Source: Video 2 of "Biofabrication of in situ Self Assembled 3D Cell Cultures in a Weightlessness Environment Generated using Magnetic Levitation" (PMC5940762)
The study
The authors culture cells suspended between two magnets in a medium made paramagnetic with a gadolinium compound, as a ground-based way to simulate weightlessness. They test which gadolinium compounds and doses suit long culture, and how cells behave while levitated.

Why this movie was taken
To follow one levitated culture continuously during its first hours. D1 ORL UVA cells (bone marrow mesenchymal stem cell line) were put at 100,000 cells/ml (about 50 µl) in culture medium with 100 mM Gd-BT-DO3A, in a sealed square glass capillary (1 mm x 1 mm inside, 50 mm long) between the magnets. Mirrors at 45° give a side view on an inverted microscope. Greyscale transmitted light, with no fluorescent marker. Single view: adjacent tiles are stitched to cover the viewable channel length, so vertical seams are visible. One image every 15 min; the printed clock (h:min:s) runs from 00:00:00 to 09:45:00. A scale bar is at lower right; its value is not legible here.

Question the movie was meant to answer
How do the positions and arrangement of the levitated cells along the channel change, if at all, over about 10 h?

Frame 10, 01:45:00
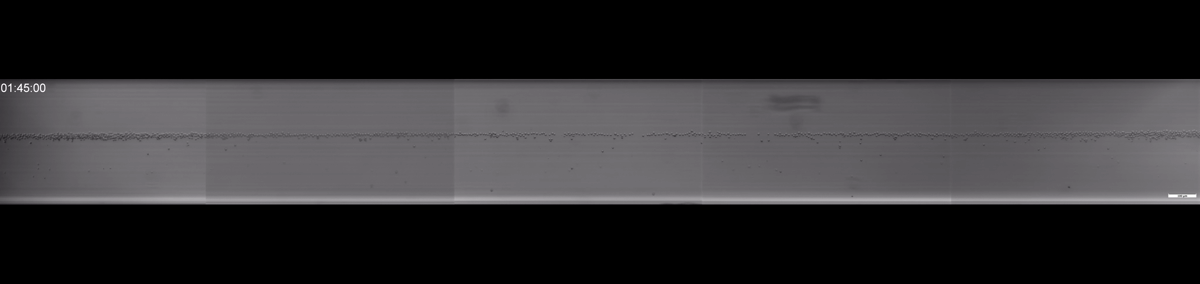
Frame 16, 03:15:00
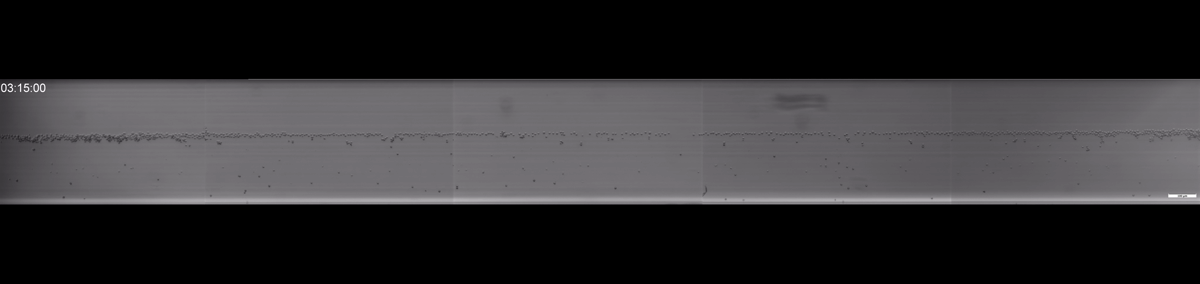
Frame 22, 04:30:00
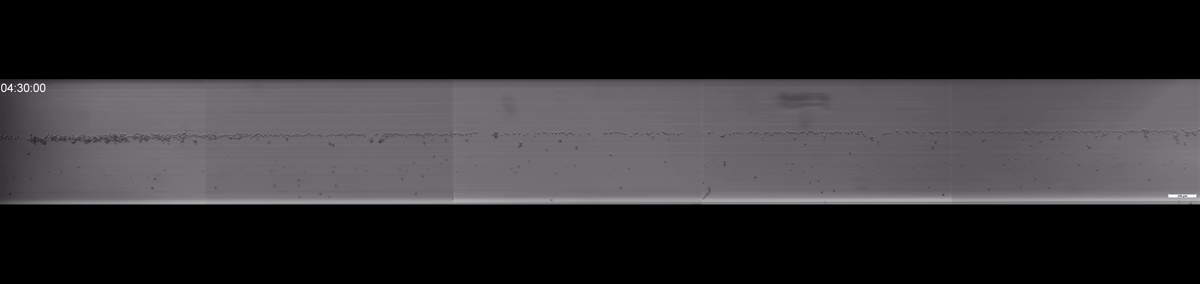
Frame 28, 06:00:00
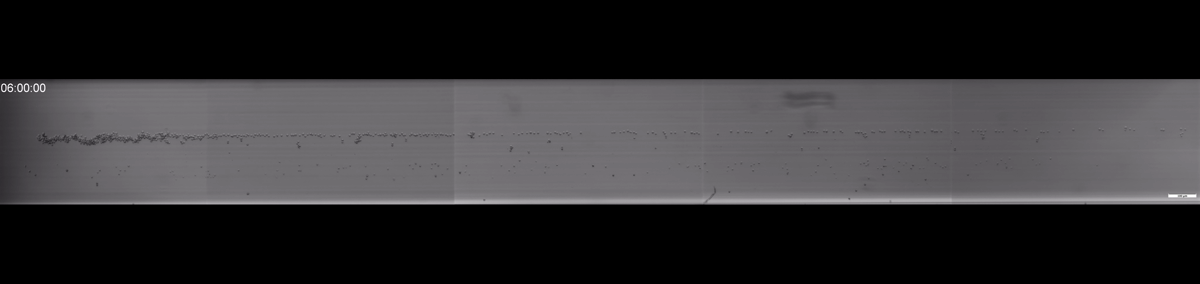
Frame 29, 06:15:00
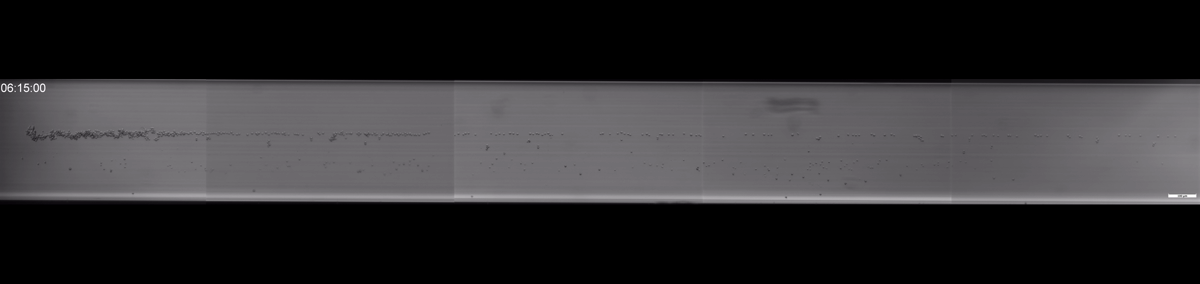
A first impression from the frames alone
One cell seems to lose levitation in two steps and reverses its drift as it drops. Seen: a dark cell sits roughly 0.1 mm below the line from about 02:45 to 04:45, creeping outward and then nearly stopping. It drops mainly between 04:45 and 05:30 and levels off near the lower population. As it drops, it begins to move inward along the channel, as the other lower bodies do. Established: levitation height reports cell density and magnetic susceptibility. Inference: a delayed, rapid drop followed by a new plateau suggests a discrete change, such as dehydration or a membrane starting to admit gadolinium, rather than steady settling. The drift reversal also supports opposite flows at two heights. Identity is inferred across 15-min gaps.

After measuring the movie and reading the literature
One levitated cell sinks in uneven stages
One cell hanging below a magnetically levitated strand sank slowly, dropped faster over about 45 minutes and paused before sinking again, and its sideways reversal fits liquid moving in different directions at different heights; why it sank is untested.

Untested first: nothing in this movie reports cell death, gadolinium entry or vertical liquid flow at the cell, so the cause of sinking stays open. The uneven path is seen in one followed cell and shared by few others: 3 of 15 sinking bodies, or 2 of 15 with a plainer tracker, this cell included.

A cell held in gadolinium medium between magnets floats where its weight is balanced, so its height reports density and susceptibility. The dark body near the strand's free end creeps from 56.5 to 47.9 px above the wall between 02:45 and 04:45, loses about 13 px in three images, and slows near 33 px by 06:00. Competing bodies lay much farther from the predicted place, a tracker without assumed drift gives the same track, and scrambled positions give no long tracks. The wall and line were steady.

The plateau is brief. Across a stage shift and tilt the body, most likely, sinks again to 21 px and holds for about an hour. A body on its path later climbs to about 35 px, but that join is by eye, and regain of height occurs in only 1-2 of 15 bodies, not the same ones under both settings. This speaks against a clean switch between two states, as does the absence of an opacity step.

Free settling is too fast to explain it if the body is cell-sized: the paper's cells level, or reach the floor without gadolinium, within minutes, against about 40 µm per 15 min here. Flow is a live but weaker rival. When a body fell, its neighbours mostly did not (median -0.02 px, 248 cases), though slightly more than usual did (10% against 6%), and the test is not sensitive. A slowly shifting equilibrium is my best inference.

The drift reversal is ordinary. Left of x 250, eight other bodies at 28-36 px move inward and speed falls to zero near 44-50 px; outward motion near the line rests on one or two bodies there. On the right the pattern is reversed, with ten or more bodies at each height quoted. Slow convection rolls would do this (inference).

The paper describes only strand formation and shortening; its stills of this culture show lower bodies without comment. The nearest paper I opened, PMC8187722, already ties height to density, live/dead separation and ion uptake. What is left is one cell's hours-long path; the single-cell levitation paper that might precede it was not readable.

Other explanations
1. Local downward flow at the strand's free end (about 0.2). For: drop begins where drift changes sign; weak neighbour correlation of vertical steps (r 0.16). Against: falling bodies' neighbours mostly keep height (median -0.02, n=248); a ~1 min relaxation estimate makes 0.2 µm/s flow shift a cell only ~10 µm (inference). No tracer at the same x and h.
2. Axial change in field or Gd concentration (about 0.1). For: after f25 x and h change together. Against: the drop starts with x nearly fixed (f20-24, x 28-30); the line's height differs by only ~3-5 px along x before f29.
3. Dying by shrinkage, or membrane leak letting Gd in (about 0.35, as the cause inside the best reading). Untested. Against: no opacity step.
4. Identity swap: about 0.05 to f28, 0.15 to f36, 0.3 for the later rise.
5. Stage/tilt artefact: excluded for the first drop (wall and line steady f14-f28); may contribute to the f28-29 step.

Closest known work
Nearest opened: PMC8187722 (passages): levitation height reports density and susceptibility, it cites live/dead separation by levitation, and states that more uptake of paramagnetic ions through a leakier membrane could lower height. Same principle; red-cell populations at equilibrium, not one cell over hours.
PMC10993277 (opened): height falls as neuronal cells become denser over days; level within 30 min; population snapshots.
PMC6994697 (opened): dying adherent cells, high mass density in apoptosis, later mass loss; no levitation.
PMC4550410 (opened): bead height and equilibration times.
PMC4507238 (single-cell levitation, Durmus et al., cited) and PMC4500223 (id guessed from memory): not in the open collection, so a time-resolved single-cell precedent is not excluded.
Left as new: only an hours-long height path of one unlabelled cell in culture, with pauses.

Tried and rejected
AIC test as proof of a discrete change: shows only uneven sinking. Contrast gain at f26 (mass 102 to 138) as darkening: vanishes after background normalisation. My first left-side flow profile included the tracked cell and a drift prior; redone without each, leaving 1-2 independent bodies near the line there. My earlier broad claim that other bodies show the same stages: narrowed to 2-3 of 15. Later rise as a main finding: dropped to a possibility. Debris displacement histograms: too sparse at left above h 44. Video 1: too short.

